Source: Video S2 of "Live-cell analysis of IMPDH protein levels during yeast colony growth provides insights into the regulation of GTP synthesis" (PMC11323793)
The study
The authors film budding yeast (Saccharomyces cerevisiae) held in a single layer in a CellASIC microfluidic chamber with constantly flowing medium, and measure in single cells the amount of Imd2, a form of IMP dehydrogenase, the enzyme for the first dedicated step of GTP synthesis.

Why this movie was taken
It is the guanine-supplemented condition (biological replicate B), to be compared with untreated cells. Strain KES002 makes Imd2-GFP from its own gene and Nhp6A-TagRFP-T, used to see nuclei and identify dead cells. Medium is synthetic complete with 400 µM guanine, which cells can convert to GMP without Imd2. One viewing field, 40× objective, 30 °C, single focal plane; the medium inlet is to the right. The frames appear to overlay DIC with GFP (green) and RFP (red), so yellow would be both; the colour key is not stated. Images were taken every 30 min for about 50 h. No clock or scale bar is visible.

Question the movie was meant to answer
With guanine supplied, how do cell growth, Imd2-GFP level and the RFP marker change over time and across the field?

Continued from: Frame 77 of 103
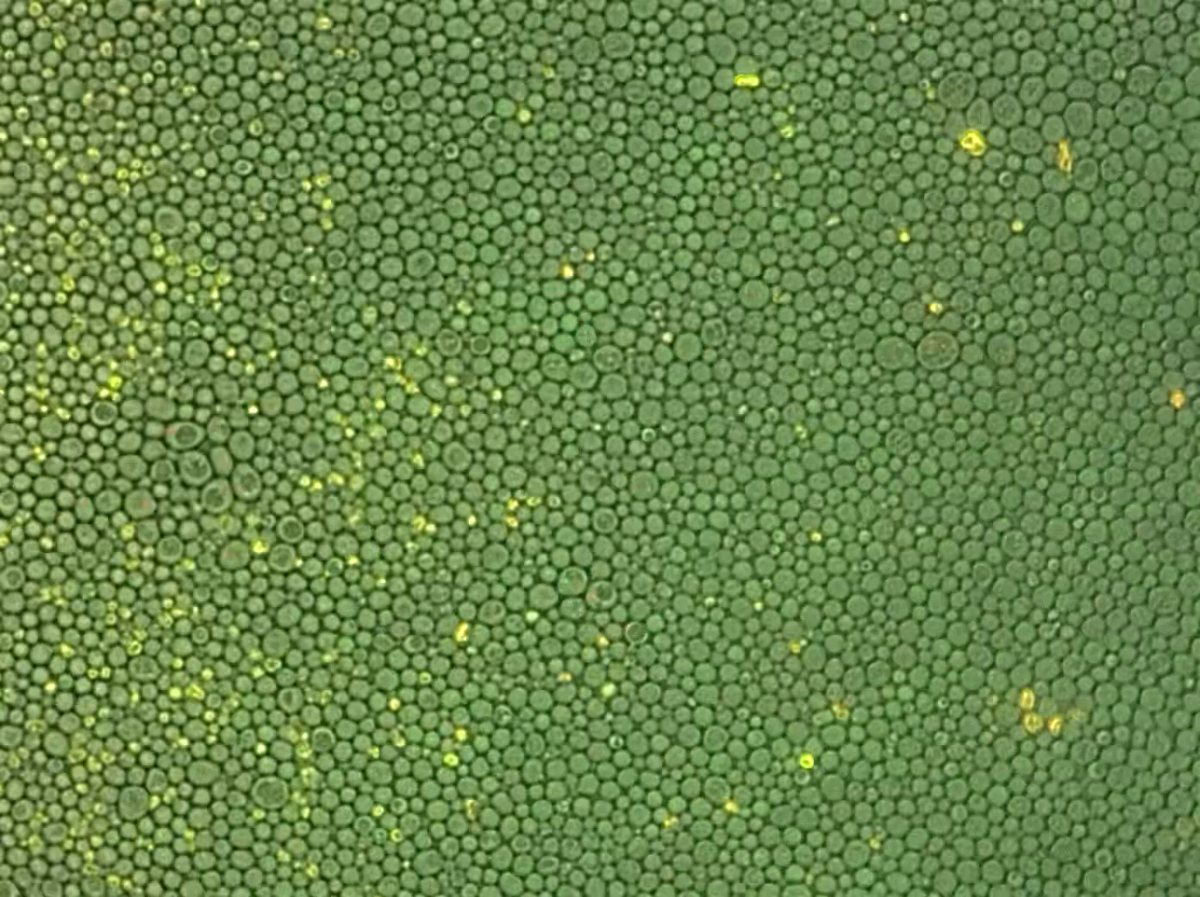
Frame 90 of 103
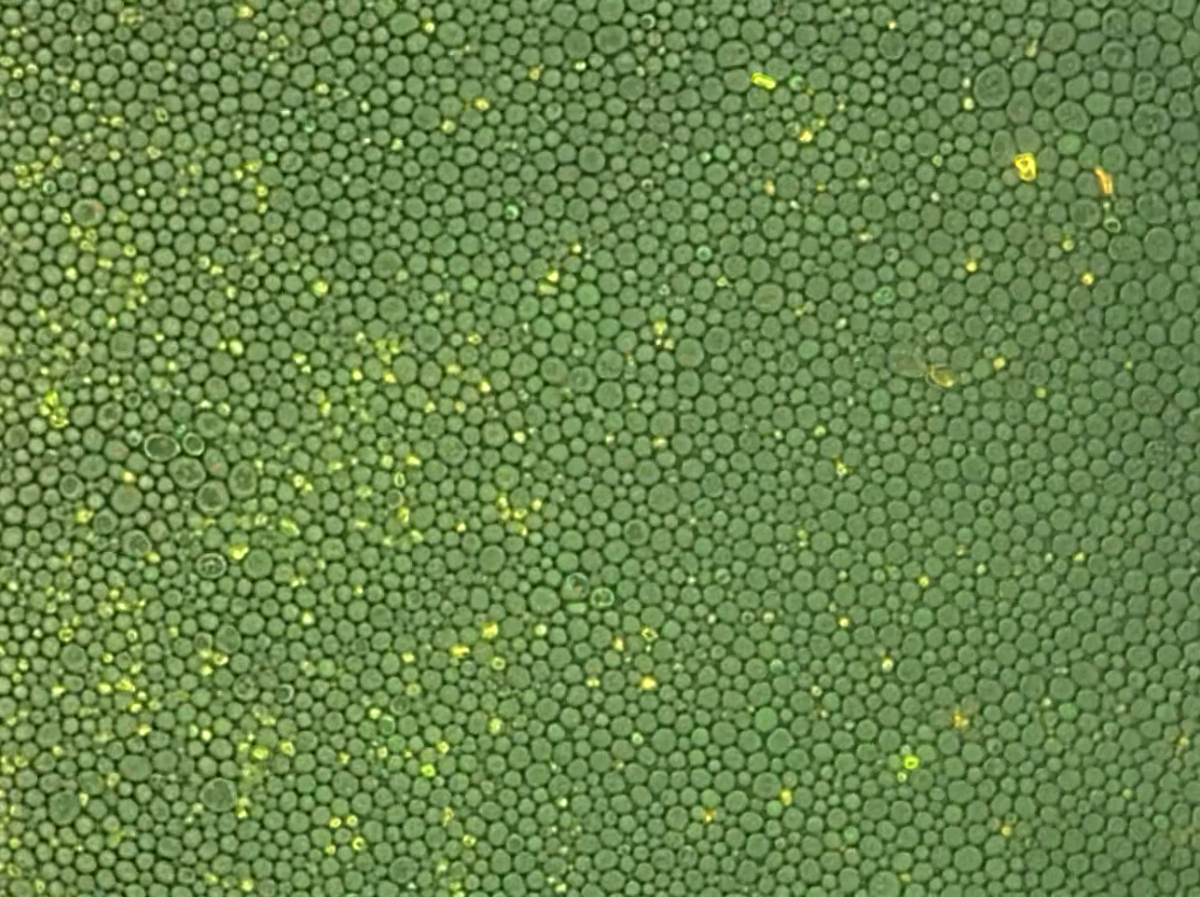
The colony is still growing, but slowly and mainly along the flow axis. Dead tracers separate by about 15–35% in 6.5 h. With little sideways spread and stable cell size, that means an area doubling of roughly 15–30 h, far slower than well-fed yeast. Expansion is strongest in part of the inlet half, where dead cells are pushed against the flow and out of the field by about frame 88.

The pattern of death is evening out. Somewhat fewer dead cells stand out downstream, probably because some are carried out and others shrink or lose fluorescence, while new ones keep appearing in the centre and inlet half. Small cells still slide past the large downstream ones, whose rims sharpen and turn refractile in two by frame 90. RFP-bright patches at the edges of some may be Nhp6A-marked nuclei pressed aside by swollen vacuoles.

One large cell near the inlet shows a dying sequence: it is ring-like by about frame 86, brightens in the Imd2-GFP channel alone at frames 88–89, and has shrunk by frame 90. Two cells of a central cluster also brighten in that channel at frame 88, then shrink. This order suggests dying rather than induction. Intact cells show no broad rise, consistent with continued guanine salvage, and their RFP-channel signal has stopped climbing downstream.

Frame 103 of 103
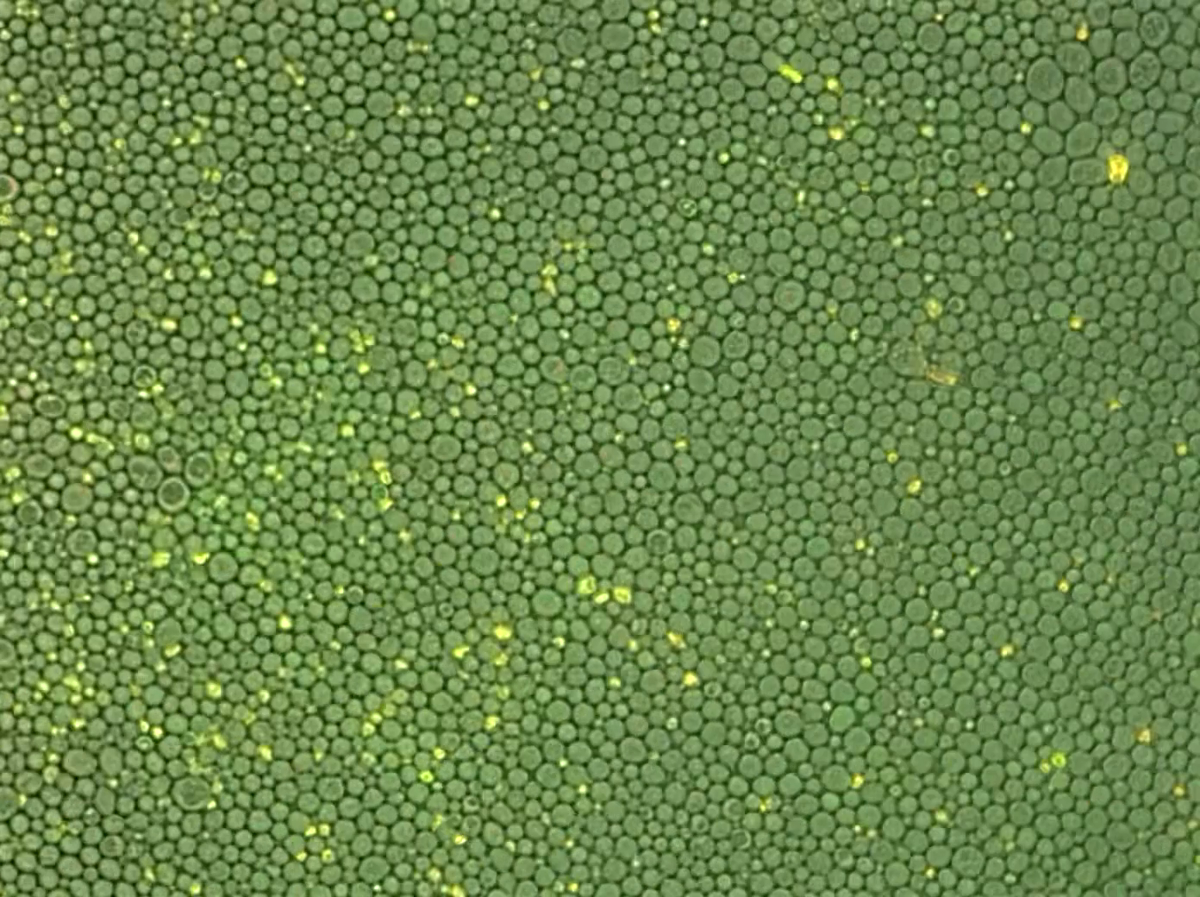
The colony ends the movie still adding area, with no stall after about 50 h. Dead tracers separate along the flow axis by about 15–20% across the centre and up to a third in one inlet-side region, moving little sideways, so living cells there must still divide or enlarge. Those in the downstream half also separate by roughly a fifth, so cells there are still contributing area as well as being pushed.

Death shows its sequence clearly. Two large downstream cells, already refractile, collapse into thin bright remnants between frames 92 and 94. In the central cluster, where two cells have already shrunk and brightened in both channels, a third granular cell brightens first in the Imd2-GFP channel at frames 92–95, then in both channels by about frame 100. That order probably reflects developing autofluorescence, since the cell's structure had already changed.

Intact cells show no broad Imd2-GFP rise through the end. At the same age, packed untreated cells in the companion movie remain clearly brighter in this channel although they too grow slowly and contain dead cells, so low demand alone does not easily explain the dim signal here. Guanine salvage probably kept GTP sufficient throughout.

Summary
Yeast make GTP de novo through IMP dehydrogenase, including Imd2, or salvage guanine directly to GMP. Known GTP feedback keeps IMD2 off when GTP is plentiful (PMC13220337), as it should be when salvage suffices.

Scattered budding founders grew and divided over the first 6.5 h, with other cells carried in. A packed sheet entered briefly at about 6 h, broke up, returned by 7.5 h and filled the field by 13 h, with division throughout the layer. From about 15 h, cells farthest from the inlet slowed and developed prominent internal rings, probably vacuoles, while upstream cells pushed neighbours against the flow. Upstream nutrient depletion is the likely cause.

From about 20 h, scattered downstream cells shrank and brightened in both channels. Such cells numbered dozens by 25 h and later appeared across the centre. Several large inlet-side cells also collapsed. Most cells stayed intact, and dead tracers kept separating to the end (51 h), showing slow continued growth with an area doubling of about 20–25 h. Intact cells never showed broad, sustained Imd2-GFP induction, but their diffuse RFP-channel signal rose, first and most downstream.

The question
The movie answers this largely. Growth is clear: fast until the field filled (frames 1–27), then slow, uneven expansion through frame 103. Imd2-GFP stayed low: its diffuse signal rose with packing (frame 23), stayed nearly level downstream, and fell by roughly a fifth near the inlet by frame 77. In the study's untreated movie, the signal above empty medium roughly doubled after packing, away from the inlet, and stayed high. That supports salvage holding Imd2 down in crowded cells, although newly packed cells looked alike in both movies and each is one field with display-scaled intensities. The RFP-channel signal in intact cells climbed downstream from about frame 31 to 77, then levelled off, and spread upstream more weakly. Untreated cells showed a similar but later rise, so it is not specific to guanine. Nuclei were rarely resolved, so it cannot be assigned to nuclear Nhp6A. Cells bright in both channels were mostly shrunken or ring-like and probably dead, first downstream (frame 51), then widespread (frames 77–103).

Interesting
1. Dead and intact cells sit side by side in the downstream zone. Neighbours may differ in age, reserves or timing of arrest. The mixture is clear, its cause a guess. Track lineages with a viability dye, and vary flow rate or glucose.

2. Unusually large cells turn ring-like or refractile before brightening, even near the inlet (frames 51–77), and small cells slide around them. Several brighten in the Imd2-GFP channel before both. Excess growth without division, old age or squeezing by the chamber could kill them; starvation is a poor explanation near the inlet. I am fairly sure of the order, unsure of the cause. Compare chamber heights, stain bud scars for age, and image an untagged strain to test whether the brightening is autofluorescence.

3. The diffuse RFP-channel signal rises downstream while Imd2-GFP stays level, beginning when dead cells are still rare. Nhp6A-TagRFP-T may build up as arrested cells stop diluting it, or starvation may raise autofluorescence. The rise is clear, its source a guess. Compare a strain without TagRFP-T, and measure nuclear signal in raw images.

